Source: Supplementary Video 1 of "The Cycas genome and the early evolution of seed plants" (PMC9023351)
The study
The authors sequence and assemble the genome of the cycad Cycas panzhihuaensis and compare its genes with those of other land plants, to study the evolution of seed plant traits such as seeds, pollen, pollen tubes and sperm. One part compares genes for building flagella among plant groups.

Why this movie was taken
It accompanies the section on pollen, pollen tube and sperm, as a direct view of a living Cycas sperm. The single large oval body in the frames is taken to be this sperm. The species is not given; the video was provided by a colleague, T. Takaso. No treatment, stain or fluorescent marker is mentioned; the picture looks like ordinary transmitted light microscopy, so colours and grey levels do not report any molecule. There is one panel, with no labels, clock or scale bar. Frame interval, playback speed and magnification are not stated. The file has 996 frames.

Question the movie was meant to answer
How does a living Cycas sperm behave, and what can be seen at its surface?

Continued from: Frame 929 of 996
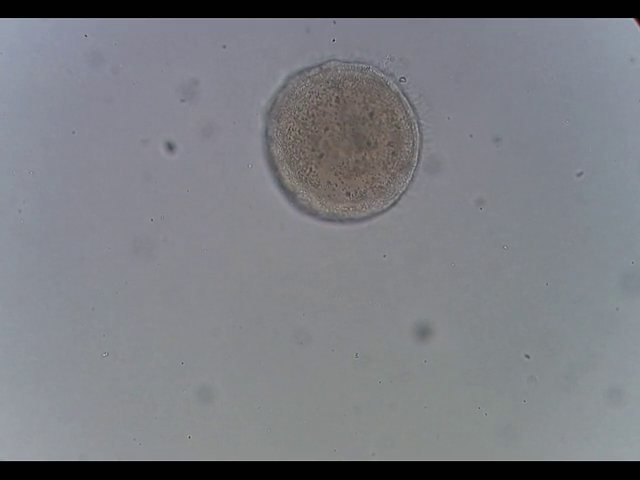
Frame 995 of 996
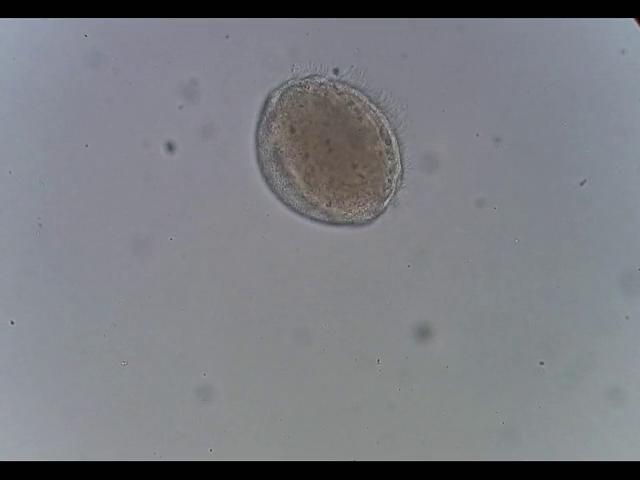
The sperm leaves its end-on pose and turns into an oblique side view, its front swinging out toward the upper right. As the circle narrows to an oval, the posterior crescent widens at the lower left, the blurred apex patch moves toward the flagellated margin, and dark granules, probably organelles between spiral turns, line up just inside it.

The cell keeps sliding left, roughly dome-first, and then down as the turn gathers pace. At the end it abruptly reverses to the right, faster than the drifting particles, so its own thrust probably drives this. The dome-first exit and reversal recur, but the front now points higher than after earlier exits, so the course loops without repeating exactly.

The ring-like particle travels left along the fringe, faster than the cell, and ends among the flagellar tips. This confirms that it lies outside the cell and suggests that flagella sweep fluid along the surface, though it may be snagged on them. To the last frame the cell remains motile and intact; individual beats are still unresolved.

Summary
The sperm is a single large cell driven by flagella on a band that appears to coil around its front half. A bare dome of granular cytoplasm lies behind a dense interior, probably mostly nucleus. The body is slightly flattened from front to rear: about 0.85 as deep as wide in side view, nearly circular end-on. It stays motile and intact throughout, repeatedly reorienting in three dimensions. Its front swings toward the viewer and then away by frame 127, and its rear dome faces us near 201. The front moves into side view by 301, opens toward the viewer and upward from 337, and points away again near 541. The same order recurs: side view near 661, apex toward us by 745, rear dome near 919, then an oblique side view by 995. Travel is slow, and partly dome-first, while the cell is end-on. It comes in bursts three to five times faster around each passage through or into side view (near 119, 281, 439, 641 and 801). In these runs the path lies about 30 to 50 degrees to the side of the front, so the cell swims obliquely. Distant particles do not speed up with it, so the bursts are its own propulsion, although slow flow contributes to its drift. Persistent uneven thrust around the spiral probably sets this inexact looping course. Outline changes mostly reflect viewing angle.

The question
The movie answers this partly. A living Cycas sperm swims, tilts and turns continuously, alternating slow end-on phases with fast oblique runs. Its surface carries a flagellar fringe confined to the front half, a smooth bare dome (281), and nested turns around an apical granular patch (337, 397, 693, 745). At 745 the innermost turn curls into the patch, supporting a single coil, though no complete path can be traced. Changing flagellar curves indicate beating, but individual beats, waves and beat direction are unresolved. Absolute speed and size cannot be measured without timing and scale; the fastest run covers about one fiftieth of a cell width per frame. One cell shows no variation among sperm, and egg-directed swimming is not tested.

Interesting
First, the rear-on pose returns near frames 201, 541 and 919, so 340 and then about 380 frames apart, while the cell travels at least five body widths along its path for a net displacement of about one. In models of many-ciliated swimmers, a chiral beat gives helical paths, but usually thin, stretched ones (PMC8187229); this loop is wide for its advance. Looping could be a search behaviour, or a result of confinement or a missing egg cue. Recurrence is clear; its cause is uncertain. Calibrated 3D tracking in deep and shallow chambers, with and without archegonial fluid, would test this.

Second, the speed bursts fall at every swing through side view. Foreshortening must hide some motion when the cell points along the line of sight, but it cannot explain all of it: the runs near 281 and 641 peak before the exact side view. The cell may also be slowed by glass while end-on and dart across when it turns away; in another swimming alga, sharp turns become more frequent near walls (PMC9586295). The slow dome-first travel before the exits (209–249, 547–609, 875–967) fits either wall drag or thrust that varies around the spiral. I am sure of the motion, not the mechanism. High-speed imaging with tracer beads, near and far from glass, could separate these.

Third, dark granules line the gaps between turns (397, 745). They could be mitochondria or plastids supplying nearby flagella. Alignment is fairly convincing; identity is a guess. Mitochondrial dye, iodine staining for starch and electron microscopy would test it.

